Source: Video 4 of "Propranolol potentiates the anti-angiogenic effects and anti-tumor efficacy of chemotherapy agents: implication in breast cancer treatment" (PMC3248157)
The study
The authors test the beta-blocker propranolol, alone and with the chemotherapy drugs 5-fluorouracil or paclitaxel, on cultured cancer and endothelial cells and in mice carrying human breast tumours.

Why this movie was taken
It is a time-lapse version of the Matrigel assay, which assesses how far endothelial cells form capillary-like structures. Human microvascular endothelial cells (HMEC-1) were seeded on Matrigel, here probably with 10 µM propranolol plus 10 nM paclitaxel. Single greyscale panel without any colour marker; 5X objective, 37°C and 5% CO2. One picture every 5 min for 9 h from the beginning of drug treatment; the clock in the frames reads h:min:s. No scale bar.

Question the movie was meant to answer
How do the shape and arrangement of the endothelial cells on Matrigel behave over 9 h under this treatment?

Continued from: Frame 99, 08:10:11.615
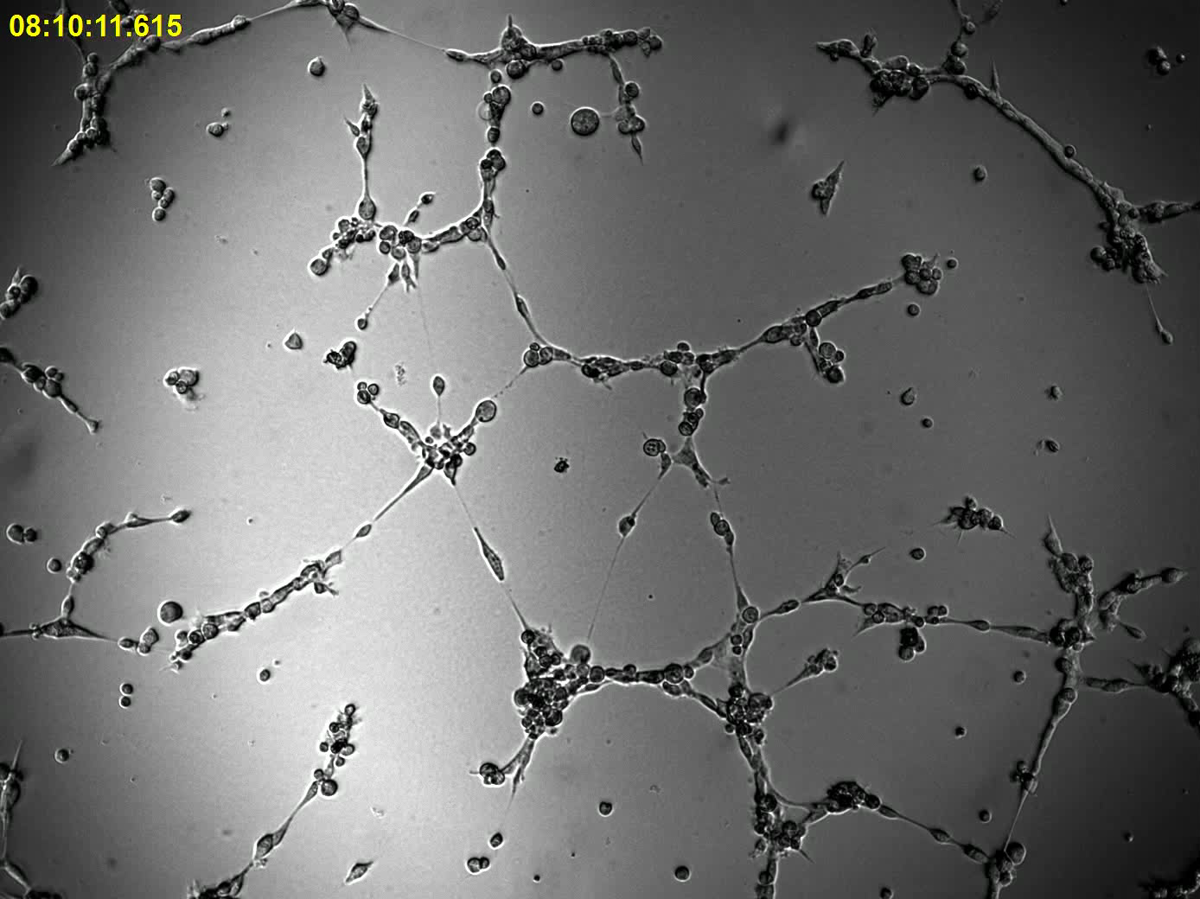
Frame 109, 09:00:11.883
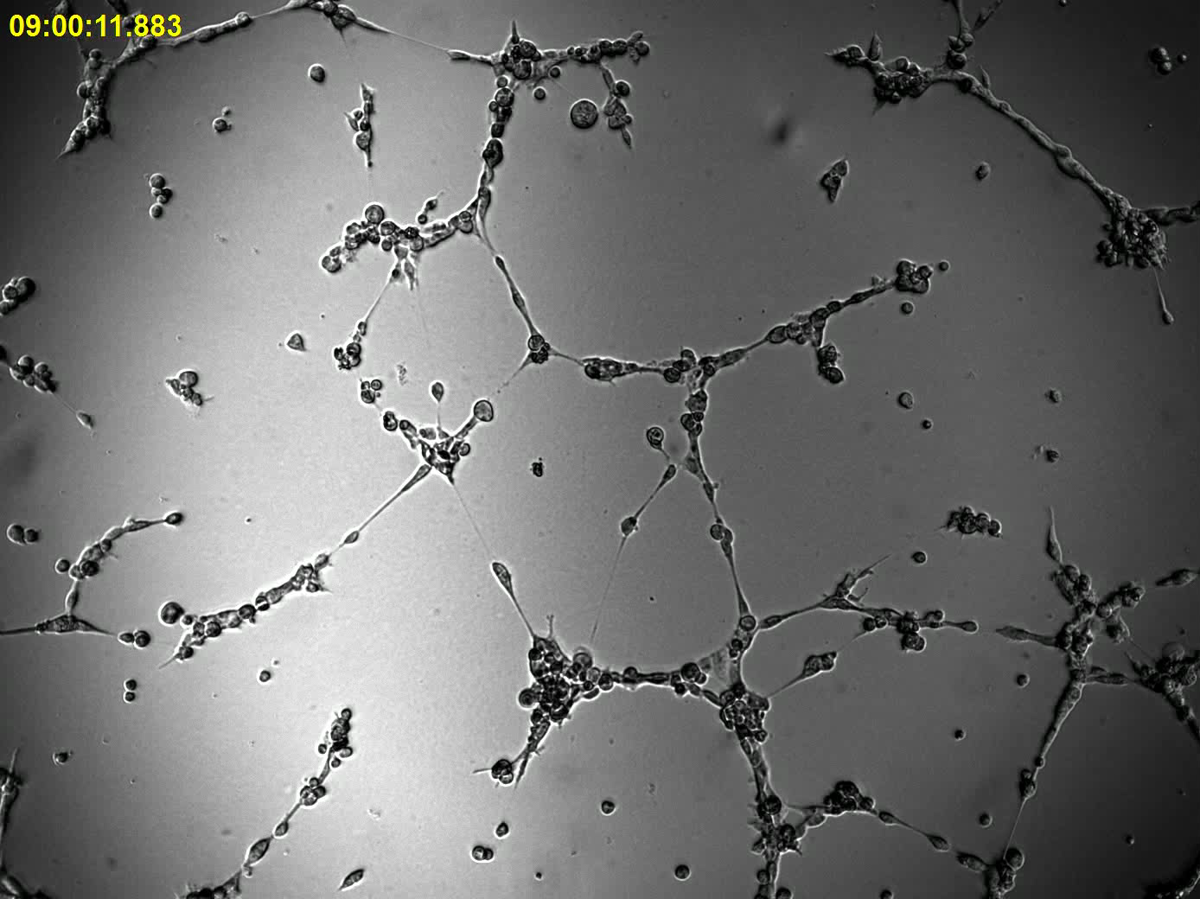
The HMEC-1 network ends the 9 h still retracting: cells draw back toward cords and nodes, and links one cell wide are the ones giving way now. The vertical branch above the upper left cluster lets go by about 8:35 and shortens into a free group, while its former anchor cell rounds up on the cluster. The lower-right chain and the branched node at the right part at 8:20, touch again at about 8:40-8:50 and are apart once more at 9:00, so cells still reach but cannot hold the contact. The spindle bridging the central node moves slowly toward the lower cluster, keeping a firm lower process while the upper one stretches into a barely visible thread. Tension is thus probably redistributing cells toward better-anchored groups, with small clumps tightening too.

Some contacts still form: a dark clump joins the cell hanging below the upper left cluster. The large central mesh survives, and the large rounded cell neither divides nor respreads.

Overall, cells elongated and built meshes, then partly lost them. The presumed untreated movie also compacts and loses meshes, yet at 9:00 nearly all its cell-covered area is one connected network, against about half here, so the weak connection is more than ordinary ageing if the movies are correctly identified.

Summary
HMEC-1 cells build a network by gripping Matrigel, reaching toward neighbours and pulling contacts into cords; the same pull, probably actomyosin tension, can also break it. At 0:00 nearly all cells are round and unorganised. By 35-45 min many are star- or spindle-shaped and touching, and short cords exist by 1:10. Branched cords form by 2:20, and larger closed meshes follow at about 2:45-3:30. From about 3:55 links are lost as well as gained. By 5:50 compaction dominates, and even the right-hand cord parts briefly from its node (5:15-5:30), yet cells reconnect the main cords by about 6:00-6:10, closing the large central mesh. From about 7:25, single-cell bridges thin, round up or let go, while most multicellular cords and clumps tighten. At 9:00 the large central mesh persists with slender supports, surrounded by free-ended branches, compact groups and cells that never joined. Links thus depend on protrusion and adhesion matching tension, a balance that altered microtubule dynamics could shift, though this movie does not test that.

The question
The movie describes the behaviour: cells go from round and scattered (0:00) to elongated and linked (2:20), build meshes (3:30-4:40), then compact and lose links while the main cords largely survive (7:00-9:00). Elongation, migration and contact formation are not abolished; they are slow, and thin bridges are poorly kept. The study's other movies help. From similar starting densities, the largest connected group at 2:20 holds about 85% of cell-covered area in the presumed untreated and propranolol-only movies, 70% with paclitaxel alone and 20% here (threads too faint to detect count as gaps, and these values vary with the detection threshold). At 9:00 the first two are still about 97% connected although meshes have merged and some have gone, while the paclitaxel-alone network has fallen from over 80% at 4:40-5:50 to about 20-40% and this one stands at about half. Ordinary ageing within 9 h therefore does not explain the fragmentation, and in HUVEC such networks were reported to disintegrate only after about 24 h (PMC9600603). Paclitaxel is the likely main cause if the file order is right; slower early linking here could be an added effect of propranolol or simple variation. Each condition is one field, so replicates of mesh number, cord length and link lifetime would decide.

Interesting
1. The granular patch between the central loop and right-hand cord moves about three cell diameters toward the forming bridge between 2:20 and 7:00 and ends beside it, although an isolated round cell nearby hardly moves until 7:00. A round cell at the patch's end travels with it, so cells may be pulling it directly or dragging gel. Confidence: high for movement, low for cause. Test: beads in Matrigel with traction mapping, with and without blebbistatin.

2. Links fail and re-form repeatedly. The right-hand cord leaves and regains its node (5:15-5:45), a spindle cell leaves and regains that cord (5:35-6:10), and the lower-right chain joins its neighbour at 6:05 and then opens, rejoins, opens, rejoins and opens again by 9:00. Late losses are mostly single-cell bridges, but cord thickness does not guarantee survival; the weak point may be one contact between two cells. Confidence: high for the pattern, low for mechanism. Test: image VE-cadherin and tubulin at such contacts under each drug, with laser cuts to measure tension.

3. A very large flattened cell rounds between about 6:35 and 7:35, keeps a thin tether for at least another half hour, and neither divides nor respreads by 9:00. It could be a polyploid cell in mitotic arrest, or poorly attached or injured. Confidence: low for each. Test: live DNA and death dyes, phospho-histone H3 staining and longer imaging.

